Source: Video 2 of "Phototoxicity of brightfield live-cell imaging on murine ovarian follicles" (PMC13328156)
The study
The authors isolate primary and secondary follicles (an oocyte surrounded by granulosa cells) from the ovaries of 4-week-old, hormonally stimulated B6/N mice by collagenase digestion and culture them on porous PTFE membrane inserts. They ask whether brightfield time-lapse is a workable way to follow follicles in a scaffold, and whether repeated light exposure affects their growth, shape and viability.

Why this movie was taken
It is one of two example time-lapses of individual follicle behaviour. It shows a single follicle from the imaged (light-exposed) group, after 48 h of culture and a medium change. Imaging is monochrome transmitted light on a widefield microscope with a 10x objective, in a chamber at 37 °C and 5% CO2. There is no stain or fluorescent marker. Single panel; the textured background is the culture surface. One image every 15 min for 24 h (97 time points, 20 ms exposures); no clock is printed. Scale bar 100 µm.

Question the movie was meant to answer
What happens to the size, outline and internal appearance of a single cultured follicle over 24 h, and when do any changes occur?

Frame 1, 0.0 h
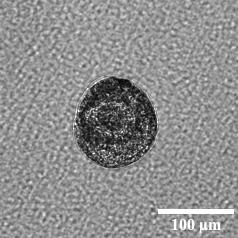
This is a single mouse ovarian follicle: an oocyte enclosed by granulosa cells, normally bounded by a basement membrane with some attached theca or stroma. In a healthy follicle, granulosa cells pass the oocyte metabolites that support its growth through gap junctions across the zona pellucida, along with cGMP, which holds a fully grown oocyte in meiotic arrest (PMC3765613); the oocyte returns GDF9 and BMP15, which promote granulosa proliferation. Growth therefore depends on the two compartments staying in contact, and over a day it should appear as modest enlargement with a smooth outline. Degeneration would more likely bring darkening, shrinkage, blebbing or loss of the oocyte. The movie tests which course this follicle takes after 48 h in culture, under repeated brief light exposure and without its ovarian blood supply and stroma.

At the start the follicle is compact and intact, about 110 by 120 µm, a size that fits a secondary follicle. Its edge is continuous, with no cells spilling out or spreading onto the membrane. A paler, granular ring in the interior, roughly 45–65 µm across, probably marks the border of the oocyte, but neither zona nor germinal vesicle can be resolved. The dense surrounding shell is probably layered granulosa cells; its darkness could reflect thickness and scattering as well as early stress, so viability cannot be judged from this frame alone.

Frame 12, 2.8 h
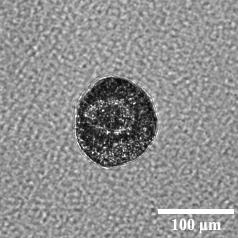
The follicle holds its size and integrity over these first hours. It still measures about 106 by 119 µm, with a continuous edge and no extruded oocyte or escaping granulosa cells. Net growth is not expected to show this soon, since granulosa cells take many hours to divide, so this says only that there is no rapid collapse or swelling.

The outline does become slightly more angular, with flatter stretches replacing parts of the smooth curve. Granulosa cells probably rearrange and pull unevenly beneath the basement membrane, or the follicle settles on the insert; mild early stress is also possible.

Inside, the border of the presumed oocyte gradually becomes more distinct and tapers toward the nearer follicle wall. This could reflect shape change or reorganisation at the oocyte–granulosa interface, but a slight rotation or settling would also bring a different plane into view. The fairly steady membrane texture argues against a large focus shift. Separation of oocyte and granulosa cells cannot be inferred.

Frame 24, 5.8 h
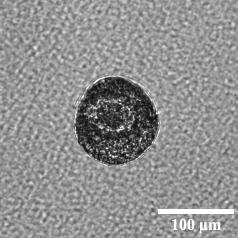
The follicle rounds up again without growing. The pointed pole of granulosa cells farthest from the presumed oocyte blunts over the first hour or two, and the follicle then widens slightly, so it goes from about 106 by 119 µm to 110 by 117 µm. That is purely a change of shape, because its projected area stays within about 1%. The granulosa cells probably re-level their tension and adhesion beneath an intact basement membrane, though slow settling or rolling on the insert could do the same. The return of a smoother curve weakens the earlier suggestion that the angular outline was early stress.

The inner border persists as an oval of about 42 by 62 µm, still narrowed toward the nearer wall, so it is probably a real, stable structure. A healthy oocyte should be nearly spherical, so this one may be deformed or seen through uneven granulosa layers. It is not extruded, and no granulosa cells escape.

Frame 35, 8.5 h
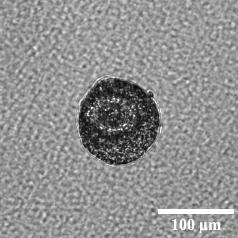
The follicle keeps its size, but its surface is no longer smooth. A rounded bump about 8–9 µm across appears between 8.0 and 8.5 h, on the flank away from the wall nearest the presumed oocyte. That is roughly the size of one granulosa cell, so a granulosa or attached theca/stromal cell may be rounding up, or pushing through a weak spot in the basement membrane, possibly one left by collagenase. An apoptotic bleb or a drifting fragment that stuck there would look the same; whether it persists, grows or multiplies should help separate these.

The shoulder on the oocyte side has also flattened gradually since about 6.8 h, so the earlier rounding was temporary and outer cells are probably still shifting tension or adhesion. At about 106 by 115 µm, the follicle shows neither growth nor collapse. The inner oval remains about 42 by 61 µm, with no sign of oocyte extrusion. One bump does not establish degeneration or light damage.

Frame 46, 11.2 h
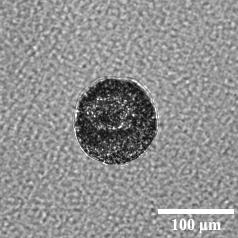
The follicle loses its surface bump rather than building on it. The bump moves along the edge, roughly 20 µm in about 1.5 h, flattens as it goes, and by 11.2 h has left a smooth outline. A growing herniation or spreading blebbing therefore looks unlikely. A granulosa or attached theca/stromal cell probably crawled and flattened back into the surface, though rotation out of profile, loss of a stuck fragment or retraction of a bleb would look similar.

The follicle also shifts about 4 µm toward the wall nearest the presumed oocyte while the membrane texture stays fixed, so it is itself moving, by slow rolling or uneven adhesion. The flattened oocyte-side shoulder rounds again, so outline changes remain reversible.

The inner oval keeps its orientation, which argues against a simple in-plane turn, but its border grows more diffuse, possibly from tilt or a changed height. At about 107 by 113 µm, there is no measurable growth, collapse or oocyte extrusion.

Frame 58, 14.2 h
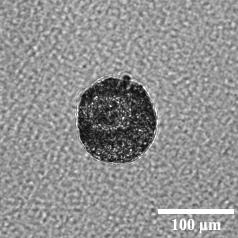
A loose body settles on the follicle, and it may be one of the follicle's own surface cells. At 13.5 h a knob about 9 µm across stands on the flank away from the wall nearest the presumed oocyte. At 13.8 h that knob is gone and a dark particle about 8–10 µm across lies roughly 20 µm off the surface; by 14.2 h a particle overlaps the edge a few micrometres from where the knob was. A rounded granulosa or stromal cell could have come loose and stuck again, but debris carried by the medium would look the same, and no frame shows the detachment. Either way, loose bodies can stick here, which keeps a stuck fragment open as the explanation for the 8.5 h bump.

The oocyte-side shoulder flattens again from about 12.8 h, with a brief nub at its margin, so outer cells probably keep shifting tension or adhesion. The inner border sharpens and rounds to about 50 by 42 µm near 13 h, then blurs, which fits slow tilting better than lasting oocyte deformation. Its centre now lies about 17 µm from the follicle's centre, against about 7 µm at the start, so the presumed oocyte is moving off-centre or the follicle is rolling.

The follicle now measures about 103 by 111 µm, with roughly 7% less projected area than at the start. The steady trend suggests slight compaction or shrinkage, unless rolling has changed its profile. The oocyte is not extruded.

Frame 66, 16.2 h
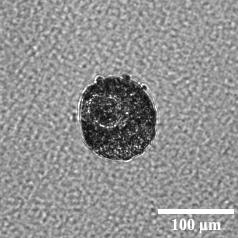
The follicle's surface becomes knobbly, and its cell layer may be starting to shed or bleb. The body that arrived at 14.2 h stays attached, so it has adhered. A second bump of similar size, about 8 µm, appears between 15.0 and 15.2 h near the oocyte-side shoulder and persists. A smaller one becomes distinct along the opposite shoulder, where the edge had been uneven since about 14.5 h, so it more likely arose locally. Outer granulosa or theca/stromal cells are probably rounding up, extruding or blebbing, which weakens the 11.2 h dismissal of spreading blebbing. A blurred body shows just off the oocyte-side wall from 16.0 h; it may have settled there or been uncovered as the wall drew back.

The follicle now measures about 100 by 109 µm. Its slow shrinkage has quickened since 14.2 h and brings it to roughly 12% less projected area than at the start, though rolling may contribute. The inner border sharpens into a rounder ring, about 48 by 42 µm, now centred about 19 µm from the follicle's centre, so the presumed oocyte remains enclosed but lies nearer one wall. Early degeneration is plausible, but light damage cannot be judged without an unexposed control.

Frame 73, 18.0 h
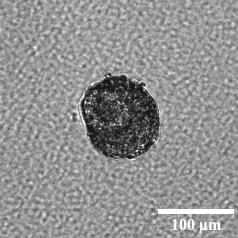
The follicle stays intact and keeps moving on the insert, and its surface protrusions do not multiply, so progressive shedding looks less likely than at 16.2 h. The protrusion at the oocyte-side shoulder stands out most around 17.0 h and travels roughly 11 µm toward its neighbour, which sinks into the outline by about 17.8 h, while the third hardly moves. Such unequal shifts rule out a simple in-plane turn; rounded granulosa or stromal cells may be crawling and flattening, or the follicle may be tilting. The inner border's fading, partial return near 17.5 h and renewed blurring also fit tilt.

The follicle drifts about 4 µm away from the oocyte-side wall, which flattens and dents slightly, probably through uneven adhesion or tension. The body beside that wall stays fixed to the membrane as the follicle moves, so it is not part of the follicle; it may be a deposit or a shed cell.

At about 103 by 110 µm, the follicle stops shrinking but does not recover: its projected area holds near 88% of the starting value, so the added width is a change of shape.

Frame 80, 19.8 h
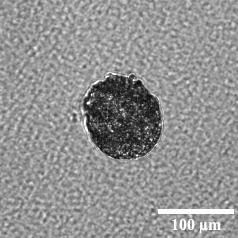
The follicle's outermost cells keep moving while the follicle itself stays intact. The protrusion that hardly moved before 18.0 h now appears to travel about 18 µm along the edge, mostly between 18.5 and 19.2 h. By 19.5–19.8 h, however, a low knob again marks nearly the place it left, so the moving protrusion could instead be the buried neighbour re-emerging or another cell rounding up. The one at the oocyte-side shoulder stays almost in place, then spreads into a low ledge by 19.8 h. Rounded granulosa or theca/stromal cells could crawl and flatten in these ways, or the follicle could be rolling out of plane.

Behind the protrusion, the shoulder flattens and gains a shallow notch by 19.5–19.8 h, probably from uneven tension or loss of surface volume. The oocyte-side wall roughens and draws about 3 µm away from the fixed body beside it. The inner border sharpens at 18.2 h, reappears as a darker oval at 19.0–19.5 h, then fades, more like changing tilt than oocyte loss. While it can be traced, its centre lies about 24 µm from the follicle's centre, so the presumed oocyte is now close to that wall.

At about 103 by 112 µm, the follicle neither grows nor shrinks further. Its interior has darkened gradually over the movie, and with the roughening this remains compatible with mild stress or compaction.

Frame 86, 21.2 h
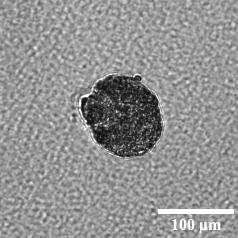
The follicle's wall begins to bulge where the presumed oocyte lies, the first local change that could be the start of oocyte extrusion. A corner on that wall becomes distinct around 20.5 h and is a broad bulge with a notch above it by 20.8 h. By 21.2 h its tip has advanced about 5 µm while the wall at the notch has sunk by a similar amount. The inner border now opens onto the bulge and is about as wide as it is, near 42 µm, which fits an oocyte pressing outward through a weakened basement membrane as the surrounding cells contract. The dark rim is probably a thin granulosa cap, so the oocyte is not free. Rolling that brings the oocyte into profile, or herniating granulosa cells, could look similar.

Elsewhere, the low ledge smooths away, and a rounded cell or fragment about 9 µm across stands out more on the surface. At about 107 by 110 µm, the follicle is not growing: the extra width is the bulge, and projected area falls by about another 3%.

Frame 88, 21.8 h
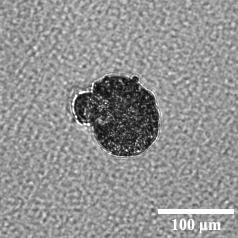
The follicle is now expelling what is probably its oocyte. The bulge advances about 4 µm by 21.5 h and about 5 µm more by 21.8 h, becoming a rounded lobe about 40 µm wide and 25 µm proud of the wall. A second notch opens on its other flank, so the follicle now grips it on both sides. Paler arcs continue the lobe's curve inward, suggesting a roughly oocyte-sized body lying half outside.

The opposite wall moves inward about 4 µm, leaving the main body about 87 by 106 µm. This fits granulosa cells contracting around a breach in the basement membrane and squeezing the oocyte out, which would strain or break its gap-junction contacts. Rolling alone now looks less likely, but herniating granulosa cells remain possible. The smooth rim could be zona or a thin cell layer. The lobe stays attached, and neither oocyte viability nor a role for light can be judged here.

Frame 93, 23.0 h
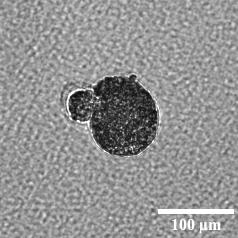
The follicle has nearly finished pushing out the presumed oocyte, but does not release it. The lobe's tip advances about 8 µm, mostly before 22.2 h, then stalls from about 22.5 h. It now stands about 32 µm beyond the wall and is 43 µm wide, close to the earlier inner border's size. Meanwhile the paler arcs inside the follicle fade and the lobe rounds, with its upper flank curving in toward the neck by 23.0 h. This fits an oocyte leaving the granulosa compartment, with expulsion stopping once the squeezing force has little left to grip. Remaining granulosa contacts or the breach's rim probably hold it there.

From about 22.5 h a small pale ring, roughly 12 µm across within a darker zone about 20 µm across, holds nearly the same place in the lobe. It could be a nucleolus within a germinal vesicle, which makes a granulosa hernia less likely, but a chance arrangement of granules is not excluded.

The main body rounds to about 89 by 105 µm without collapsing; a body this size leaving would remove only about a tenth of its volume. Granulosa cells probably close in behind it. Ongoing gap-junction support is doubtful but untested.

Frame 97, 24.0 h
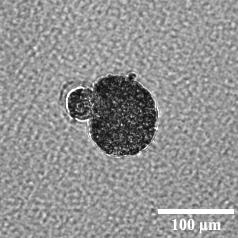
The follicle holds the presumed oocyte half outside: expulsion has stopped and release does not follow. The lobe is still about 43 µm wide and 33 µm beyond the wall, moving only 2–3 µm while keeping a broad contact. The main body stays near 89 by 106 µm, so the granulosa cells neither collapse nor visibly pull the lobe back in.

The pale ring and the darker zone around it persist in the lobe to the end and shift only slightly with it. They are probably a nucleolus and germinal vesicle, which strengthens the oocyte reading, though diffraction from granules remains possible. If real, they mean the nucleus is intact. Growing oocytes are held in prophase anyway (PMC11579420), so this does not prove viability or continued granulosa support.

A rounded cell or fragment stands prouder on the distant shoulder, so surface shedding remains possible.

Over 24 h the follicle slowly compacts and darkens rather than grows, then changes abruptly after about 20.5 h. Rat follicles on flat plates often rupture once they reach 200–250 µm (PMC1262772); this one is about half that and shrinking, so outgrowing its wall is an unlikely cause. A local basement membrane failure with contraction of granulosa or attached theca cells would fit, but neither is visible. Collagenase, culture or light could contribute, which one follicle cannot separate.

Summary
A follicle depends on granulosa cells staying coupled to the oocyte inside a basement membrane. This one begins compact and intact, about 108 by 120 µm, with a presumed oocyte outlined inside. Over the next 20 h it does not grow but slowly loses area and darkens. Its outline flattens and rounds reversibly, probably through uneven granulosa tension or slow rolling. A bump present at 8.5 h is gone by 11.2 h. More rounded cells or fragments sit on the surface from 14.2 h, one of them seen floating free beforehand, just after a similar knob left the surface.

From about 20.5 h the wall beside the presumed oocyte bulges. A lobe pushes out fastest between 21.2 and 22.2 h, then stalls from about 22.5 h. At 24.0 h it is 43 µm wide and still attached, and the main body is about 87 by 105 µm. Local basement membrane failure with contraction of the surrounding cells could have squeezed the oocyte out. Rupture, contraction and loss of coupling are inferred.

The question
The movie answers this partly. Timing and outline are clear: the follicle stays rounded with small reversible changes (0.0, 8.5, 16.2 h), begins to bulge by 21.2 h and is two-lobed at 24.0 h. Size falls: projected area is about 95% of the start at 8.5 h, 93% at 14.2 h and 88% from 16.2 to 19.8 h, and ends near 86% even counting the lobe, though rolling or a change in height could explain part of this. Internally, the follicle darkens by about a sixth relative to the background, which can accompany compaction or atresia. The presumed oocyte border is visible at 0.0–16.2 h, comes to open onto the bulge, and is absent from the main body at 24.0 h. The paper's other example, two touching follicles that were also imaged, gains about 14% in joint area with a knobbly surface throughout and no extruded lobe, so neither shrinkage nor expulsion is inevitable under imaging, and surface knobs alone do not mean degeneration. Brightfield cannot establish oocyte identity or viability, and without an unexposed control the role of light stays open.

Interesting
1. The presumed oocyte lies increasingly off-centre before expulsion: about 7 µm from the follicle's centre at 0.0 h, 11 µm at 8.5 h, 19 µm at 16.2 h and roughly 24 µm by 18.5–19.2 h. One granulosa side may thin hours before the wall fails. I am moderately sure of the shift, less of its cause, since rolling could mimic it. Z-stacks with labelled membranes and laminin would distinguish these.

2. Expulsion is fast, then stalls, in a follicle that is shrinking and well below the 200–250 µm at which rat follicles on flat plates often rupture (PMC1262772). Contraction rather than growth pressure may drive it, with remaining contacts or the breach's rim holding the oocyte; confidence is moderate. Inhibiting ROCK or myosin II, cutting the wall with a laser, and imaging laminin and transzonal projections would test this.

3. A pale ring about 12 µm across, inside a darker zone of about 20 µm, holds its place in the lobe from about 22.5 h to the end. It may be a nucleolus in a germinal vesicle, suggesting an oocyte that has not resumed meiosis; I am fairly sure the structure is real, less of its identity. DNA and lamin staining would test identity, and a viability dye with further culture would test survival.

